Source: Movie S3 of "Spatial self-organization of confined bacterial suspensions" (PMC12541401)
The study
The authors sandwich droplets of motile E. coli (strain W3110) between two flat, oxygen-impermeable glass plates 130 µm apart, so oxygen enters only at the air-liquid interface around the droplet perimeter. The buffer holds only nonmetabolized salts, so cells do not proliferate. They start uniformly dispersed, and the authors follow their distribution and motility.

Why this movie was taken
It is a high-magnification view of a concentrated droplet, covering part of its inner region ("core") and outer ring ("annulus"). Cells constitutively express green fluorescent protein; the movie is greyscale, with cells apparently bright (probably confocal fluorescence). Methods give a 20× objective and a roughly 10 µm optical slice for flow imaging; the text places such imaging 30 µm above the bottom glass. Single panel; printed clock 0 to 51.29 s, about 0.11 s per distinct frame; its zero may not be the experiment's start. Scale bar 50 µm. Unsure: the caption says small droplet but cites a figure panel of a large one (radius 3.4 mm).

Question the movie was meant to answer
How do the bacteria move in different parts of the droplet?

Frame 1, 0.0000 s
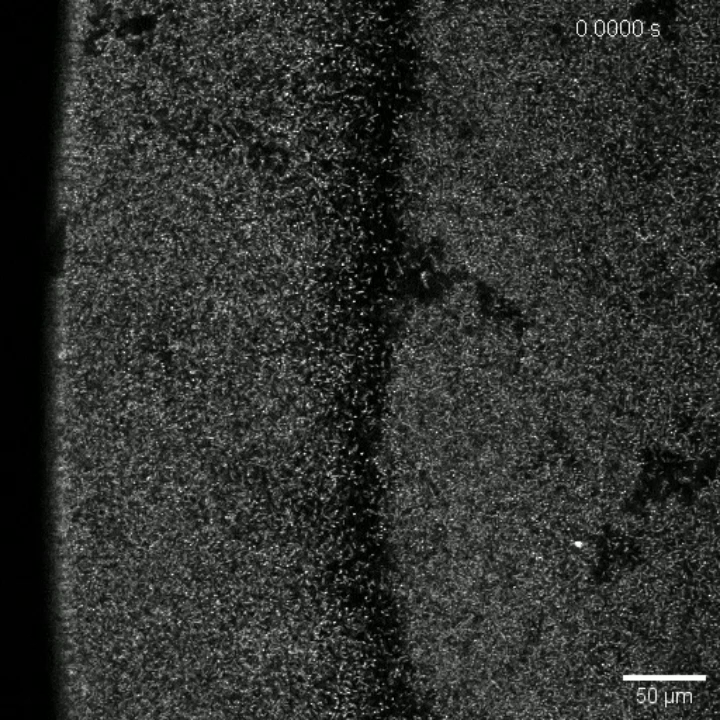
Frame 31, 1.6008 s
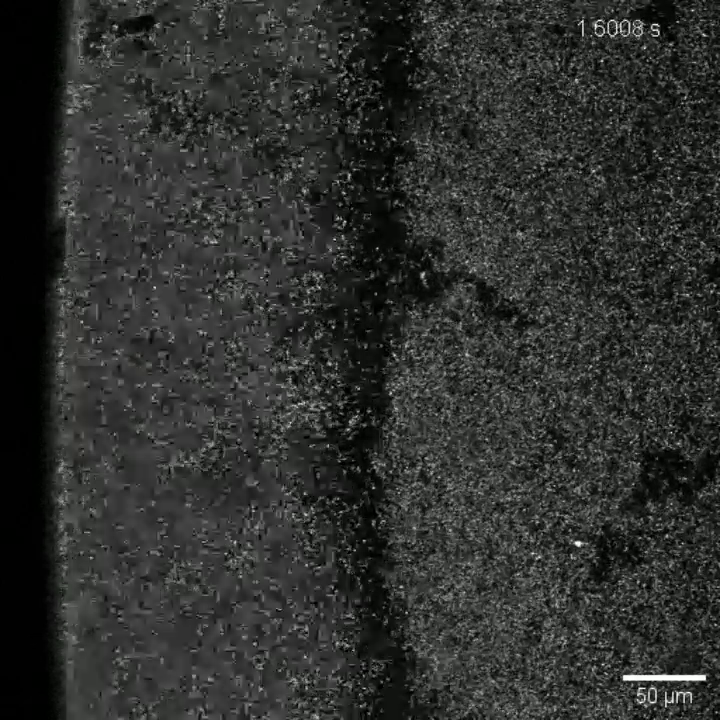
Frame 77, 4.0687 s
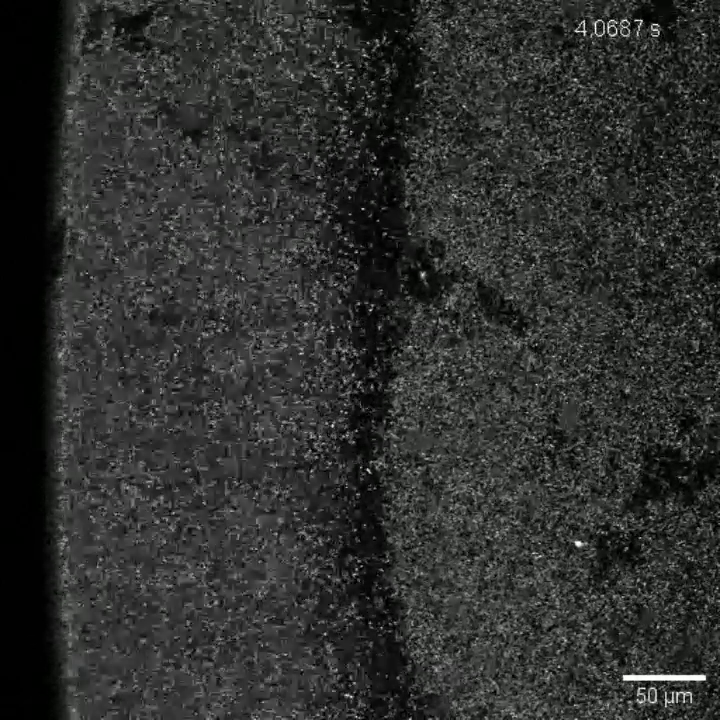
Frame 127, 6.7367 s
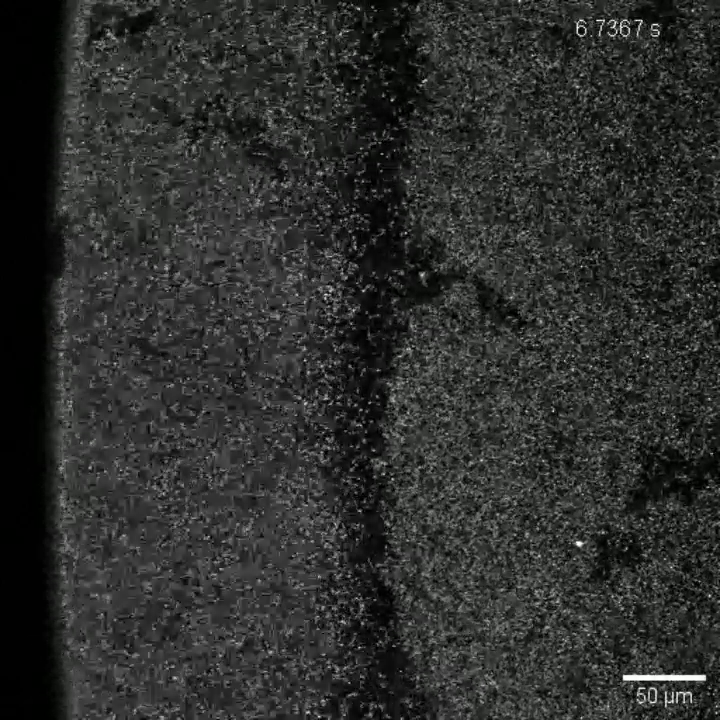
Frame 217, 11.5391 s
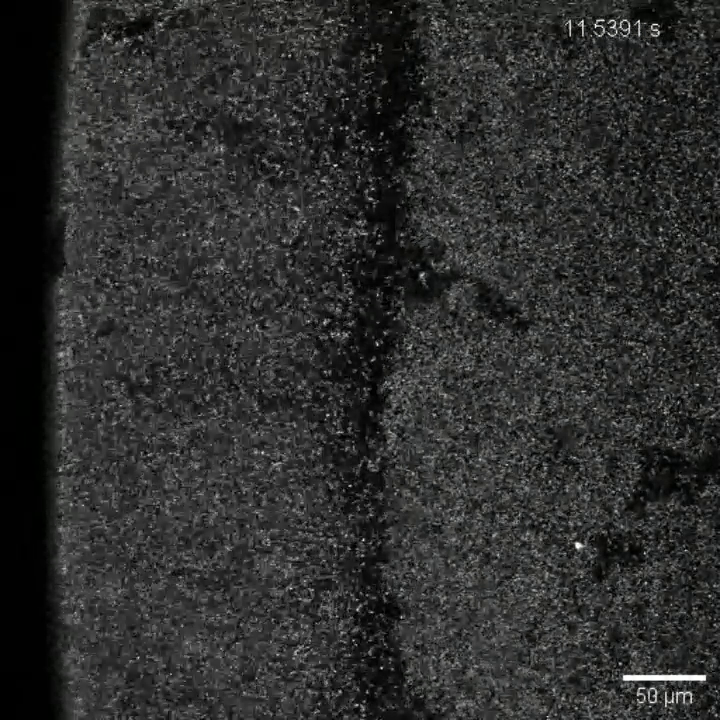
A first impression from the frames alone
The core edge stays put tens of micrometres from vigorous stirring, perhaps more still than swirl-driven flow should allow. Seen: the annulus and its inner edge reorganise within fractions of a second to seconds, with incursions and bays of about 10-20 µm, while the core edge stays within about 2 µm (notes) and the notch, main gaps and bright clump hold position. Established knowledge: between no-slip plates 130 µm apart, flow decays laterally over roughly the gap divided by pi, about 40 µm, which is similar to the strip width. Inference: if the edge excursions were swirls several µm/s fast, some motion should reach the core and shift its edge by micrometres within seconds. Either the excursions are mostly independent swimmers turning back, the swirls average out too quickly, or the core resists shear (weak gel, aggregate or matrix network). This bears on whether the core is only unpowered cells or also a mechanically different material.

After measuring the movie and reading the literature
Immotile core's rim is nudged, not frozen
In one 51-second movie the edge of the motionless bacterial core keeps its average position, but the outer 50 µm or so of the core is jostled alongside the swimming cells next door, so the edge is not as still as it looks; whether the core is a soft solid or just a thick layer of settled cells remains untested.

In this droplet, swimming E. coli in an outer ring face a core of oxygen-starved cells across a cell-poor strip. The first reader saw the core edge stay put and asked whether the core resists shear. The decisive tests, tracer beads and a flow calculation, cannot be run on this single compressed movie, so the core's stiffness stays open. What can be tested is whether the core is really still.

On average it is: the median edge stays within half a micrometre for 51 s, while the swimming side of the strip fluctuates by 5 µm and the fixed droplet boundary shows no meaningful drift. In detail it is not. Parts of the edge wander by 2 µm. Core texture near the edge moves about 0.34 µm per second, against a floor near 0.145 µm beyond 110 µm, and this excess appears in 18 of 18 rows radially and 16 of 18 tangentially. The shared part decays over about 36 µm.

The rim also moves with the strip flow beside it: correlation is positive in 18 of 18 rows radially and 16 of 18 tangentially for the nearest pair, though weak (r 0.14-0.16), and absent 110 µm inside. At intermediate distances it is patchy, down to 8 of 18 rows. Correlation cannot say whether fluid drag or cells bumping the rim does the work.

One test gave a split answer. Radial rim displacement grows steadily with time, as in a viscous bed. Tangential rim displacement levels off after about 4 s, as elastic restraint or reversing swirls would cause. I therefore keep a weak solid as a live rival at about 18%, against 70% for a plain settled bed. The notch, gaps and clump do not decide it, because they may be debris on glass.

One unexpected feature remains. Texture within about 70 µm of the edge drifts outward, in 18 of 18 tiles at each distance from 11 to 41 µm, at 0.04-0.07 µm/s, against the inward stream the paper reports. Yet the edge does not advance with it, and the notch clump shifts slightly the other way. Slumping with loss at the rim, return flow or an apparent drift could each explain this; all are untested.

The paper plots a still core on average and a few flow patches near its boundary, but does not analyse the rim. In bacterial swarms, particles in an immobilised domain already fluctuate as the active boundary nears (PMC6299137). The claim of excess stillness is not supported; the jostled rim is a new case of a known kind.

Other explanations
(a) Weak gel, aggregate or yield-stress bed: about 18%. For: tangential rim displacement levels off after about 4 s; notch, gaps and clump persist. Against: radial rim displacement does not level off and core texture correlation falls from about 0.77 at 0.5 s to 0.04-0.17 at 48 s. Persistent gaps and clumps may be debris or shadows on glass, since similar dark objects persist inside the moving annulus.
(b) Stillness or motion created by video compression: about 6%. Compression is heavy and could suppress motion, but would not easily give displacement that tracks strip flow only in nearby rows.
(c) Only Brownian or PIV noise: about 5%. Fits the deep floor, not the rim excess or coupling.
(d) Stage or focus drift: about 1%; static control shows none.
For the outward texture drift (all untested): slumping of the settled bed with loss at the edge (35%), slow texture replacement or settling through the slice mimicking drift (30%), return flow at this depth (25%), evaporation flow (10%; the paper quotes 0.05 µm/s, but the drift vanishes within 90 µm).

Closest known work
PMC6299137 (passages opened): interface between motile and UV-immobilised Serratia swarm cells. Same: flows agitate passive cells near the boundary; a trapped tracer begins to fluctuate when the interface is about a velocity correlation length away; interface width 4-10 µm. Differs: cells in contact in an agar swarm, and the domain erodes within about 60 s; here there is a cell-poor strip and an anoxic settled core whose mean edge holds for 51 s. Left as new: only the measured profile of jostling inside such a core (about 36 µm, one movie) and the unexplained outward texture drift.
PMC12541401 (source, opened): mean flow and PIV maps, no rim analysis.
Title and opening only: PMC11509676 (tracers in quasi-2D motile suspensions, no immotile domain); PMC13490374 (bacterial turbulence moving a liquid-liquid interface); PMC12806025 (bioconvection).

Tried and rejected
Rigid registration of an edge strip containing annulus cells lost lock; replaced by edge-following tiles. Annulus PIV gives speeds near the search limit in the dense annulus, so it was used only near the strip, averaged. Long-lag direct tracking loses 9-16% of rim tiles and clips large steps, so the elastic-or-viscous question was redone with chained short steps; my earlier statement that rim displacement does not saturate survives for the radial direction only. Stage drift rejected by the static control. A whole-frame codec event rejected for the coupling: none at 110 µm depth or about 100 µm row offset. Clump and gaps as proof of rigidity rejected: they may be debris on glass. A Hele-Shaw calculation was not attempted because the annulus velocities are unreliable.

